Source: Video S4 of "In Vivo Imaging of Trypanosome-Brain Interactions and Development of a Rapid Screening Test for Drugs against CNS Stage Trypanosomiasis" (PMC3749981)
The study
The authors infect mice with the GVR35 strain of Trypanosoma brucei brucei, modified to express firefly luciferase or mCherry. They follow the parasites by whole-body bioluminescence and by multi-photon microscopy through the thinned skull, with and without drug treatment.

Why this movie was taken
It is part of the microscopy of the meninges of an untreated, anaesthetised mouse, 25 days after infection with luciferase-expressing GVR35. Luciferase is not seen here; the label is DB75, a fluorescent diamidine injected intravenously, which can stain trypanosomes and also host cell nuclei. It is probably the blue signal. A marker of blood plasma was injected too, probably the red signal; the colours are not stated for this movie. Single field, 49 frames, about 0.12 s apart; the printed clock runs from 0 to 5.899 s. The caption gives a frame width of 424 µm, but the size of the nuclei suggests a smaller field, so treat the scale as unsure.

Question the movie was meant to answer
Can trypanosomes be seen in this tissue, where are they relative to the blood vessels, and do they move?

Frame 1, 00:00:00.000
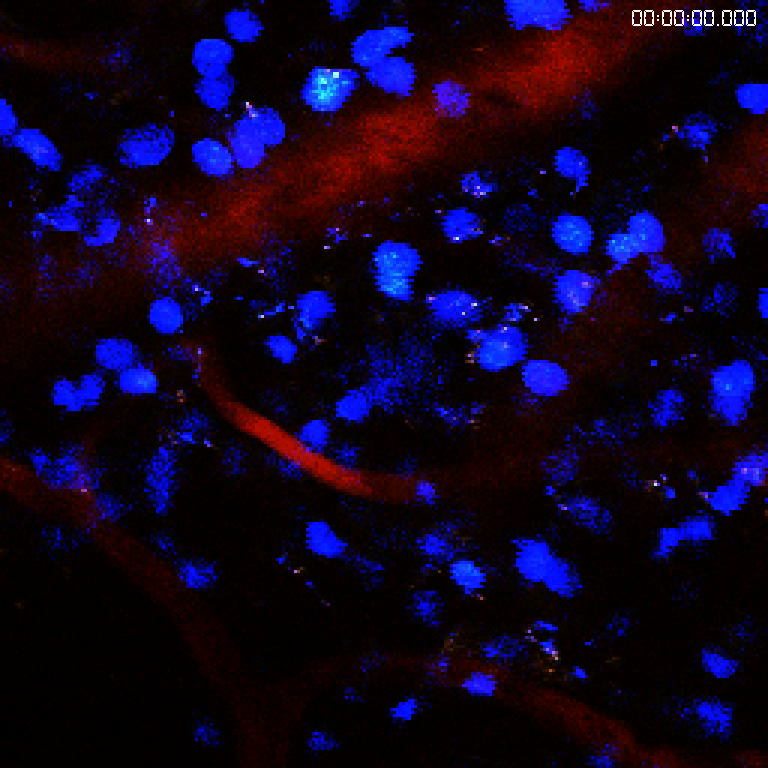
We are looking into the meninges, the vascular connective tissue covering the brain, where blood vessels run among fibroblasts, macrophages and other immune cells. *T. brucei* swims with a flagellum attached along its slender body, and in other work it leaves the blood and settles in meningeal tissue spaces, mainly the dura (PMC4400075). DB75 binds AT-rich DNA, so it can mark a trypanosome's nucleus and kinetoplast (its mitochondrial DNA), but also host nuclei. The movie therefore asks whether any labelled object outside the vessels moves like a parasite.

At day 25 this tissue is rich in cells: large, rounded DB75-positive bodies, most likely host nuclei, crowd the spaces between vessels, singly and in clusters. Many may belong to infiltrating leukocytes, as expected in meningeal inflammation, but shape alone cannot separate these from resident cells. The plasma marker fills a wide vessel, probably a venule, a narrow curved vessel of capillary type, and a dimmer branching one, so these vessels still contain plasma. Faint signal among the nuclei could be leakage or an out-of-focus vessel.

Between the nuclei lie small DB75-positive specks and short streaks, candidates for trypanosomes. Some carry signal in several channels. Autofluorescent host granules could do that, but so could the parasites: in other infected mice, DB75-labelled trypanosome nuclei and kinetoplasts often fluoresce at longer wavelengths too, while host nuclei do not (PMC4400075). Only movement can now distinguish them.

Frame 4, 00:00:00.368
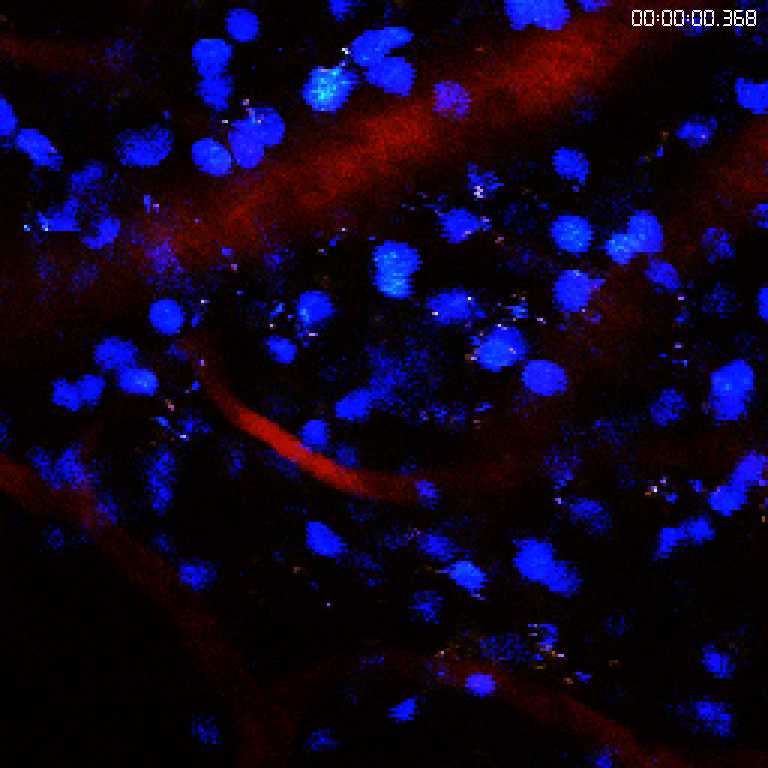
Small DB75-positive bodies in the tissue spaces are moving, as expected if they are live trypanosomes, and one already makes headway. In the tissue between the capillary's upper end and the wide vessel, a slender body with a bright point behind it advances toward the vessel by about 0.7 of a nuclear width in 0.37 s. The body is probably the parasite's nucleus and the bright point perhaps its kinetoplast, which would put the flagellar tip in front.

Beside the round nucleus between the wide vessel and the curved capillary, specks and short streaks regroup at every step of about 0.12 s without such clear progress, and similar changes occur among the nuclei elsewhere. Host nuclei hold position throughout; tissue pulsation would carry both together. Host leukocytes crawl far too slowly for this, so a beating flagellum is the likely motor. The specks with signal in several channels move like the rest, so they are probably parasite organelles rather than fixed host granules.

In the wide vessel, the mottling of the plasma marker changes, and the capillary's plasma dims over part of its length for one frame, probably as unlabelled blood cells pass.

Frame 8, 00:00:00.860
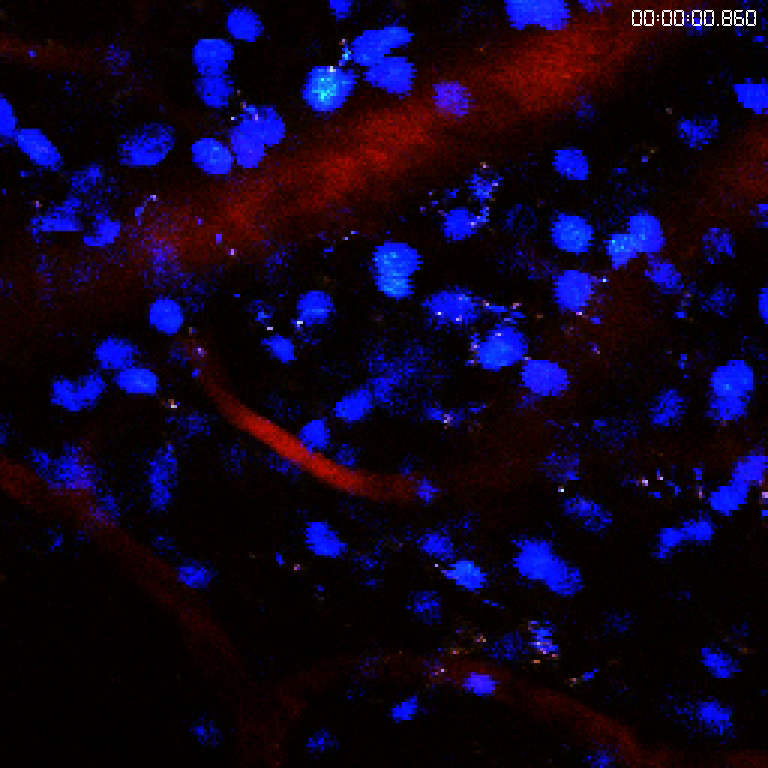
The parasite heading for the wide vessel keeps its order, body in front and bright point behind, but slows to about a third of a nuclear width in half a second as it turns. Its leading part now overlaps the blurred border of the vessel; from one optical plane it could lie above, below or against the wall.

Most other probable trypanosomes wriggle within the same tissue pockets, while the host nuclei do not move. Near the wide vessel, specks beside a host nucleus regroup until they form a bent chain reaching toward the neighbouring nucleus, as a flexing slender body could. Flagellar bending would also carry parts of a parasite in and out of the thin optical plane. Above the far end of the curved capillary, faint scattered signal gathers into a compact DB75-positive body with bright points. Below the nuclear cluster beside the capillary's upper end, several specks disappear; those parasites may have turned out of focus rather than left. Because a moving cell can be broken into fragments during scanning, the specks cannot be counted as individual parasites.

The capillary's plasma dims for one frame along its far half, probably another blood cell passing.

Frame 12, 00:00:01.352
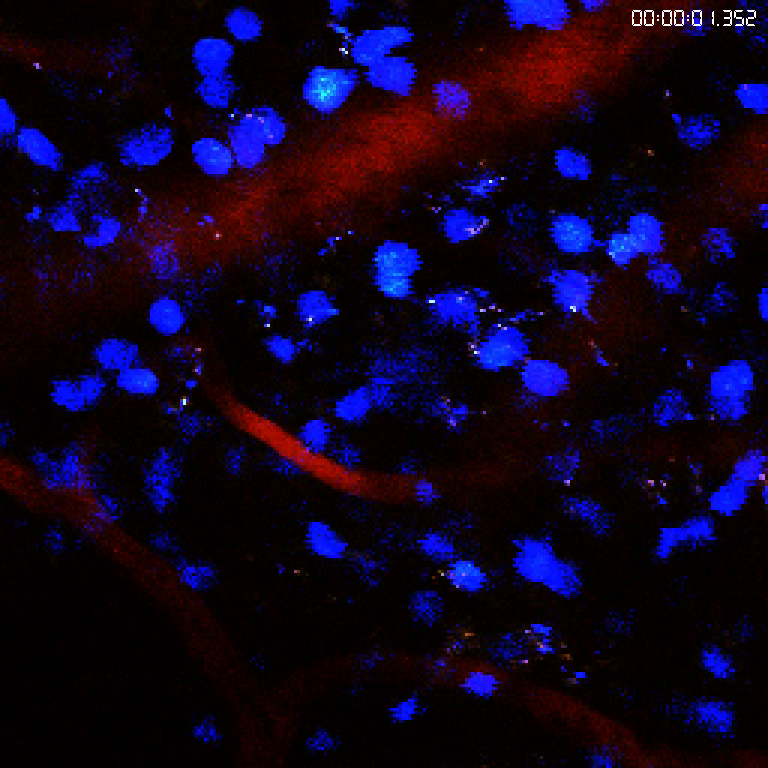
The parasite at the wide vessel's border now slides across the vessel's outline, body first and bright point behind, by about half a nuclear width in half a second. With a nucleus of 6 to 10 µm that is roughly 7 to 11 µm/s, a swimming speed. Blood in a perfused vessel would carry it out of view far sooner, so it is more likely in the tissue above or below the vessel, or along its wall, than in the stream.

Other parasites bend within their pockets. The chain near the wide vessel comes apart over about a quarter second: some specks stay curled against the host nucleus, while a separate streak lies by its neighbour. One parasite may have bent partly out of the optical plane, or the chain may have been two parasites in contact. Between the nuclear cluster and the upper end of the curved capillary, specks form a slender arc, so close to the vessel that the plane cannot show which side of the wall it is on.

The capillary is perfused. Dark gaps in its plasma marker appear for two frames, at different positions, then vanish, as expected when unlabelled blood cells, probably erythrocytes, displace plasma. The sampling is too slow to give flow direction, and the gaps carry no evident DB75 signal.

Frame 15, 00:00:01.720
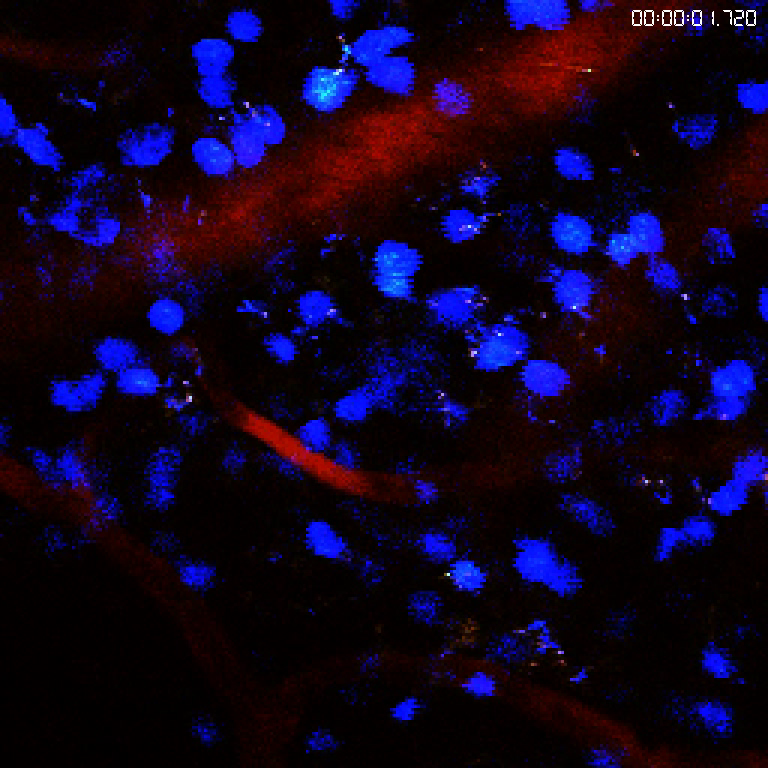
One probable trypanosome turns while others advance. Beside the round nucleus between the wide vessel and the capillary, scattered specks draw out into a slender streak that swings round until it points away from that nucleus, while its bright point stays at the end nearest the nucleus. This fits a single bending parasite, the point perhaps its kinetoplast. The parasite crossing the wide vessel's outline moves on by another two thirds of a nuclear width. On the vessel's far side, a slender body slides toward a strongly labelled nucleus with its bright end leading. If that end is the kinetoplast, this cell is backing up; in other work, about half of persistent swimmers in narrow pillar arrays or collagen move backwards (PMC3499580).

By the capillary's upper end, the arc breaks up and its brightest specks gather in the gap beside the capillary, so this parasite may have curled up or turned out of plane. Host nuclei hold still.

The wide vessel carries something new: a thin bright streak lies inside its outline in the last frame only, smeared by fast flow during scanning. In other dural movies, trypanosomes in the blood appear as such streaks (PMC4400075), so it could be one, but debris or another cell is not excluded. In the same frame the capillary's upper part loses plasma signal, probably to a blood cell.

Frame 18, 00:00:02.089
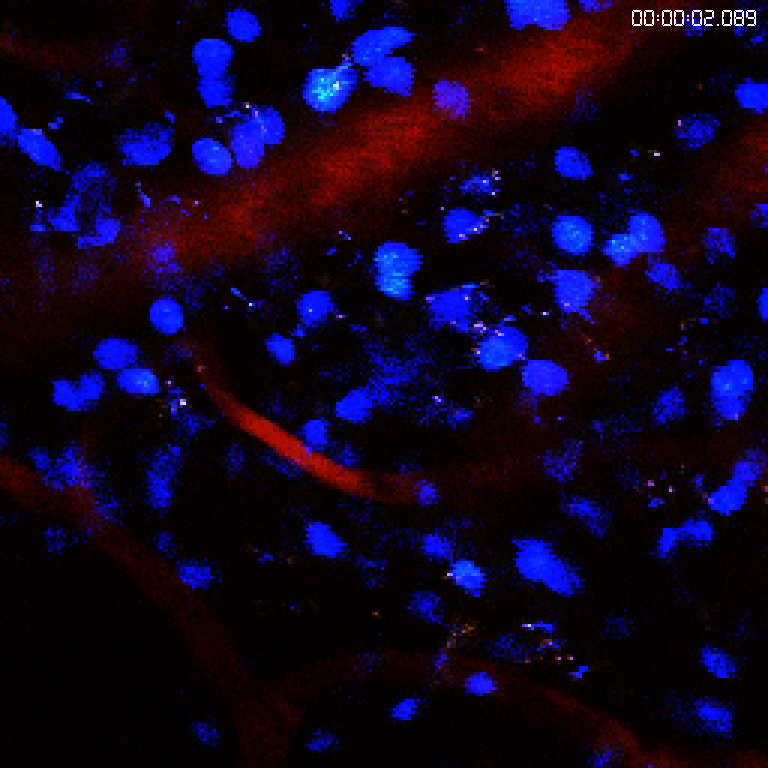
The streak beside the round nucleus has stopped merely turning and starts to travel. Its bright point leaves the nucleus by about 0.4 of a nuclear width in 0.37 s, with the slender body ahead of it pointing to the wide vessel, as in forward swimming. The parasite that crossed the vessel's outline slows and nearly stops near the vessel's blurred end, while across the vessel the body that moved bright end first slides over the outline of the strongly labelled nucleus, above or below it. Runs therefore start and stop independently, which tissue motion or flow would not produce.

Also across the wide vessel, near an elongated host nucleus, a compact DB75-positive body shifts little while a line of specks appears between it and that nucleus, with a bright point at the nuclear end. This could be one parasite swinging into the plane or a second one arriving.

The wide vessel's bright streak is gone in the very next frame, as expected if flowing blood carried it off, though its identity stays open. Host nuclei hold position.

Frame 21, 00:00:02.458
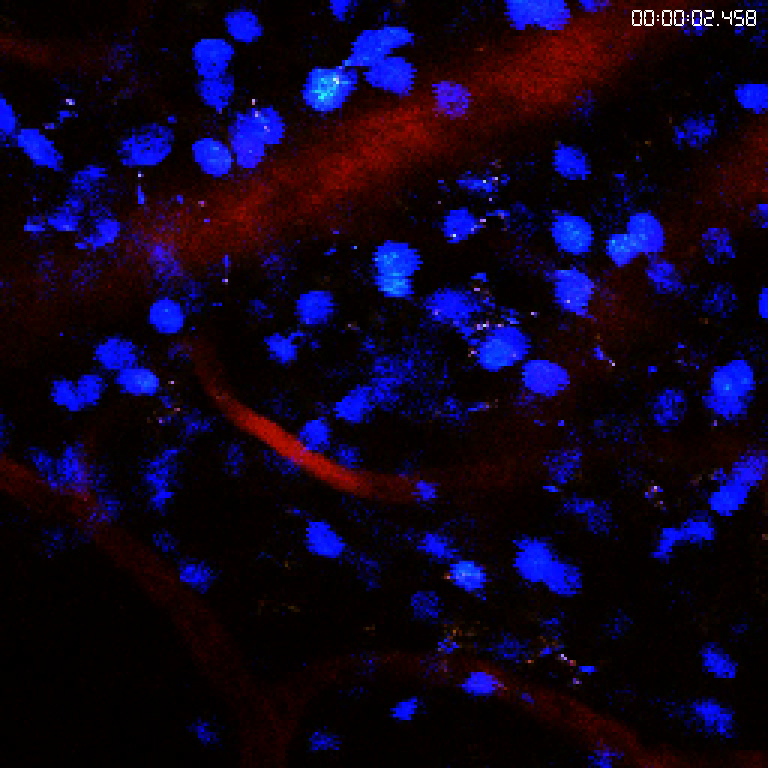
The parasite that left the round nucleus now makes a clear run. Its bright point moves nearly a nuclear width toward the wide vessel in 0.37 s, with the slender body in front, and turns upright as it reaches the vessel's border. Assuming a nucleus 6 to 10 µm wide, this is roughly 14 to 24 µm/s, near the maximum of about 21 µm/s measured for *T. brucei* in culture medium (PMC3499580). The bright point trails, so if it is the kinetoplast this cell swims flagellar tip first.

Across the wide vessel, the line of specks by the elongated nucleus also draws away from it, bright point behind, which favours a parasite setting out rather than one swinging in place.

Others stay local. An isolated parasite far from the wide vessel keeps its small DB75-positive body in place while bright points beside it contract toward it and reappear on the opposite side within about 0.4 s, as flexing or rolling around a fixed position would do. Farther out, a slender arc is reduced to a few specks one frame later, probably a parasite crossing the optical plane. Nearby nuclei hold still, and no comparable streak reappears inside the wide vessel.

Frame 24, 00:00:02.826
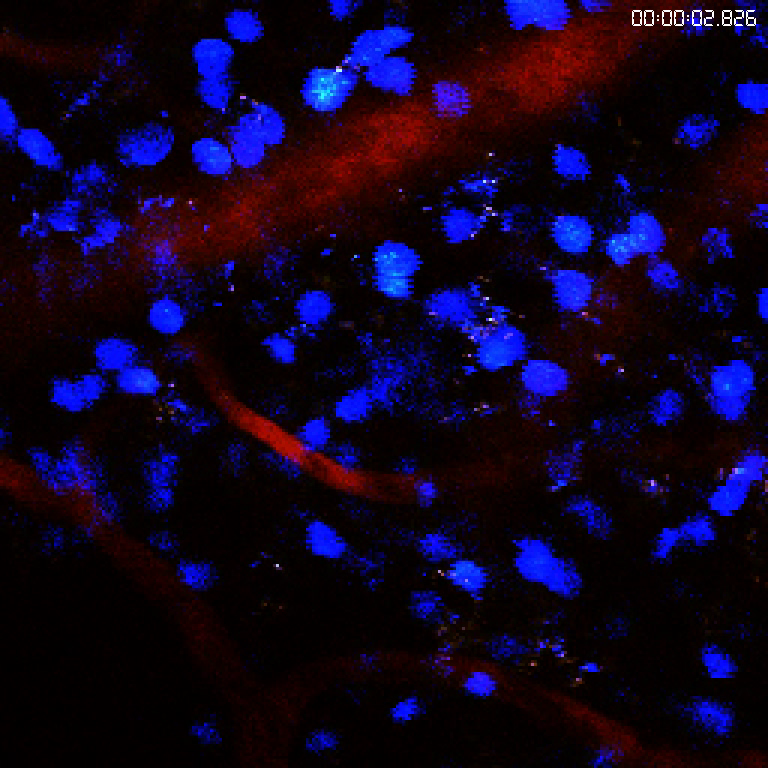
One run ends as another goes on. The parasite that swam to the wide vessel's border stalls there, upright, its bright point shifting back slightly. Across the vessel, the parasite from the elongated nucleus keeps moving away through open tissue: a broken diagonal line of DB75-positive specks, bright point behind, advances about half a nuclear width in 0.37 s.

Others bend around a nearly fixed end. In one between a round nucleus and the dim branching vessel, the bright point, possibly a kinetoplast, shifts little for nearly 0.4 s while the streak attached to it steepens, then shortens into a compact patch. One end may be held by tissue while the beating flagellum throws the rest around, partly out of the optical plane. Host nuclei around it do not follow. At the wide vessel's blurred end, an upright streak gives way to a flat, jagged row of specks, probably a parasite swinging round; the vessel edge is too blurred to place it inside or outside.

A dark gap crosses the capillary's plasma signal again without DB75 signal, consistent with another passing blood cell.

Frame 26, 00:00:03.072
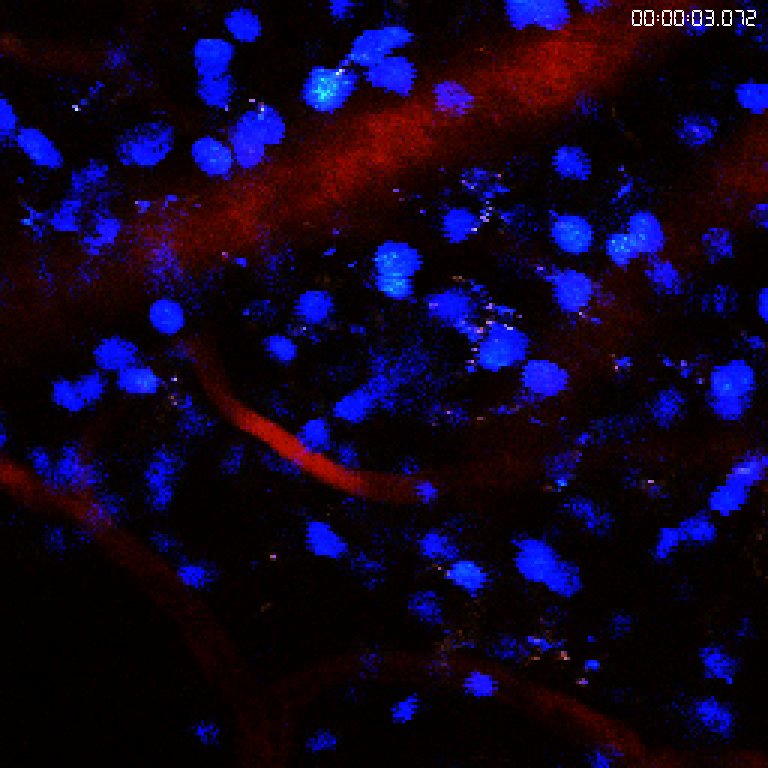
One probable trypanosome extends beneath a host nucleus. In the tissue near the curved capillary's far end, a compact knot of specks flattens into a row, then lengthens into a slender line whose front reaches under the nucleus while its rear stays put. This fits a parasite straightening or rolling into the optical plane, though a second one joining it would look similar.

Across the wide vessel, the broken diagonal line keeps its order, body ahead and bright point behind, and the point advances another quarter of a nuclear width in a quarter second, so this parasite is still swimming. Beside the wide vessel, the beaded chain against a host nucleus stays almost fixed while the patch beyond it opens into a loop, again as if part of a parasite were held and the rest free to bend. Tissue spaces in one field therefore hold parasites in both states.

The capillary's dark gap lasts one more frame, then plasma signal fills it, consistent with a blood cell moving on.

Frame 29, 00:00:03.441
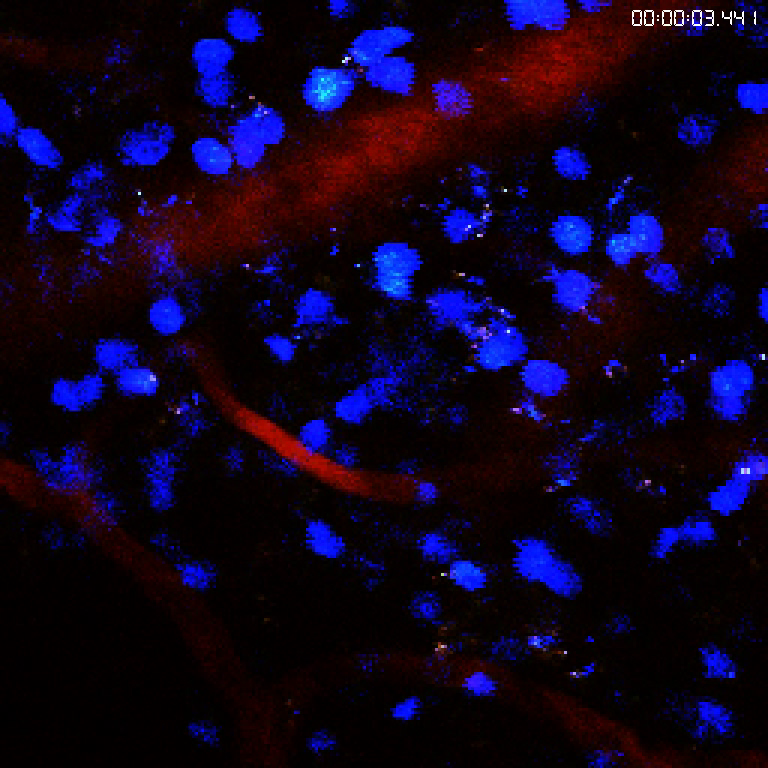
The parasite beneath the host nucleus now pulls its rear forward and starts to travel. After its front reached under the nucleus, its bright trailing point follows by more than half a nuclear width in the last quarter second, and the body ahead tips from rising to falling while the nucleus holds still. What looks like shortening is thus at least partly the rear catching up, as in a swimming cell.

Across the wide vessel the earlier swimmer stalls: its bright point stops, its body fades, and turning out of focus explains this as well as departure. Between the vessel and a paired nucleus, broken specks join into a slanting streak with a bright upper end, probably another parasite coming into the optical plane. Farther from the vessel, bright specks close into a small ring, perhaps a parasite curling.

A fainter, shorter bright streak lies inside the wide vessel for one frame at about 3.3 s, again something carried by fast flow, of unknown identity. The capillary stays almost entirely filled with plasma marker.

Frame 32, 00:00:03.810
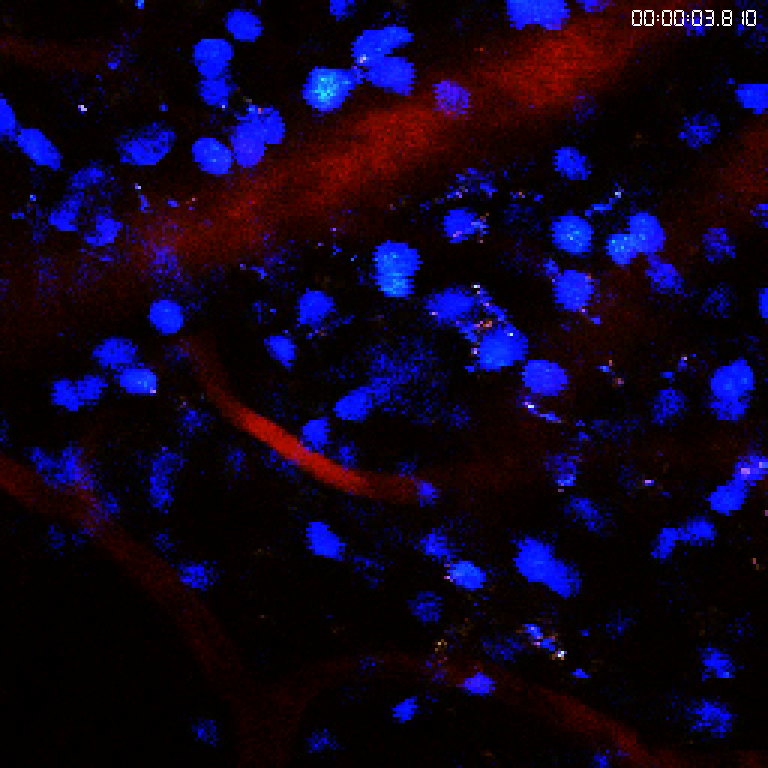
Two probable trypanosomes now advance side by side. The streak between the wide vessel and the paired nucleus swings away from that pair toward a neighbouring large nucleus, a steep line becoming a hooked, flatter one. Its bright end follows by about 0.4 of a nuclear width while its front gains half, so the cell is moving forward along its own bend rather than pivoting on a held end.

Beneath a host nucleus, the body that began to travel draws out over about 0.37 s into a thin line, and its bright trailing point creeps forward by about a third of a nuclear width. The point may be its kinetoplast; the parasite seems to straighten as it swims. Farther out, the small ring opens into a short slanting row, supporting a curled parasite uncurling.

Host nuclei hold still, and the capillary stays largely filled with plasma marker. By its upper end, the bright specks fade, so that parasite has left the plane or moved away.

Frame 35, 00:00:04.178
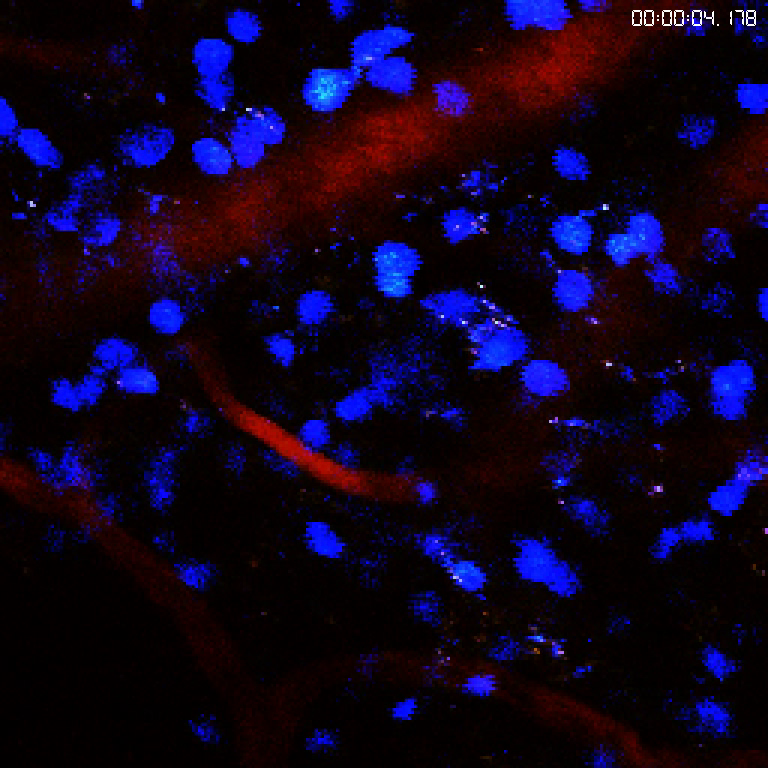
Both swimming parasites keep going. The thin body slides out from beneath the host nucleus over about 0.37 s, its bright point shifting by about two thirds of a nuclear width, more than half the visible streak, while the line flattens. The second, coming from beside the paired nucleus, advances nearly half a nuclear width in the same time, and its front reaches the edge of a large nucleus. The nuclei hold still, so tissue drift cannot explain either. In both cells the bright point trails; *T. brucei* normally swims flagellar tip first with its kinetoplast toward the rear, so this fits forward swimming, though a body sliding obliquely through the optical plane could mimic part of a shift.

Others remain local. The parasite that uncurled farther out regroups around its bright point without net progress. Below the capillary's far end, specks line up along a host nucleus over the last frames, probably a parasite pressed against or passing over that cell.

A dark gap crosses the capillary's plasma for one frame without DB75 signal, probably another blood cell.

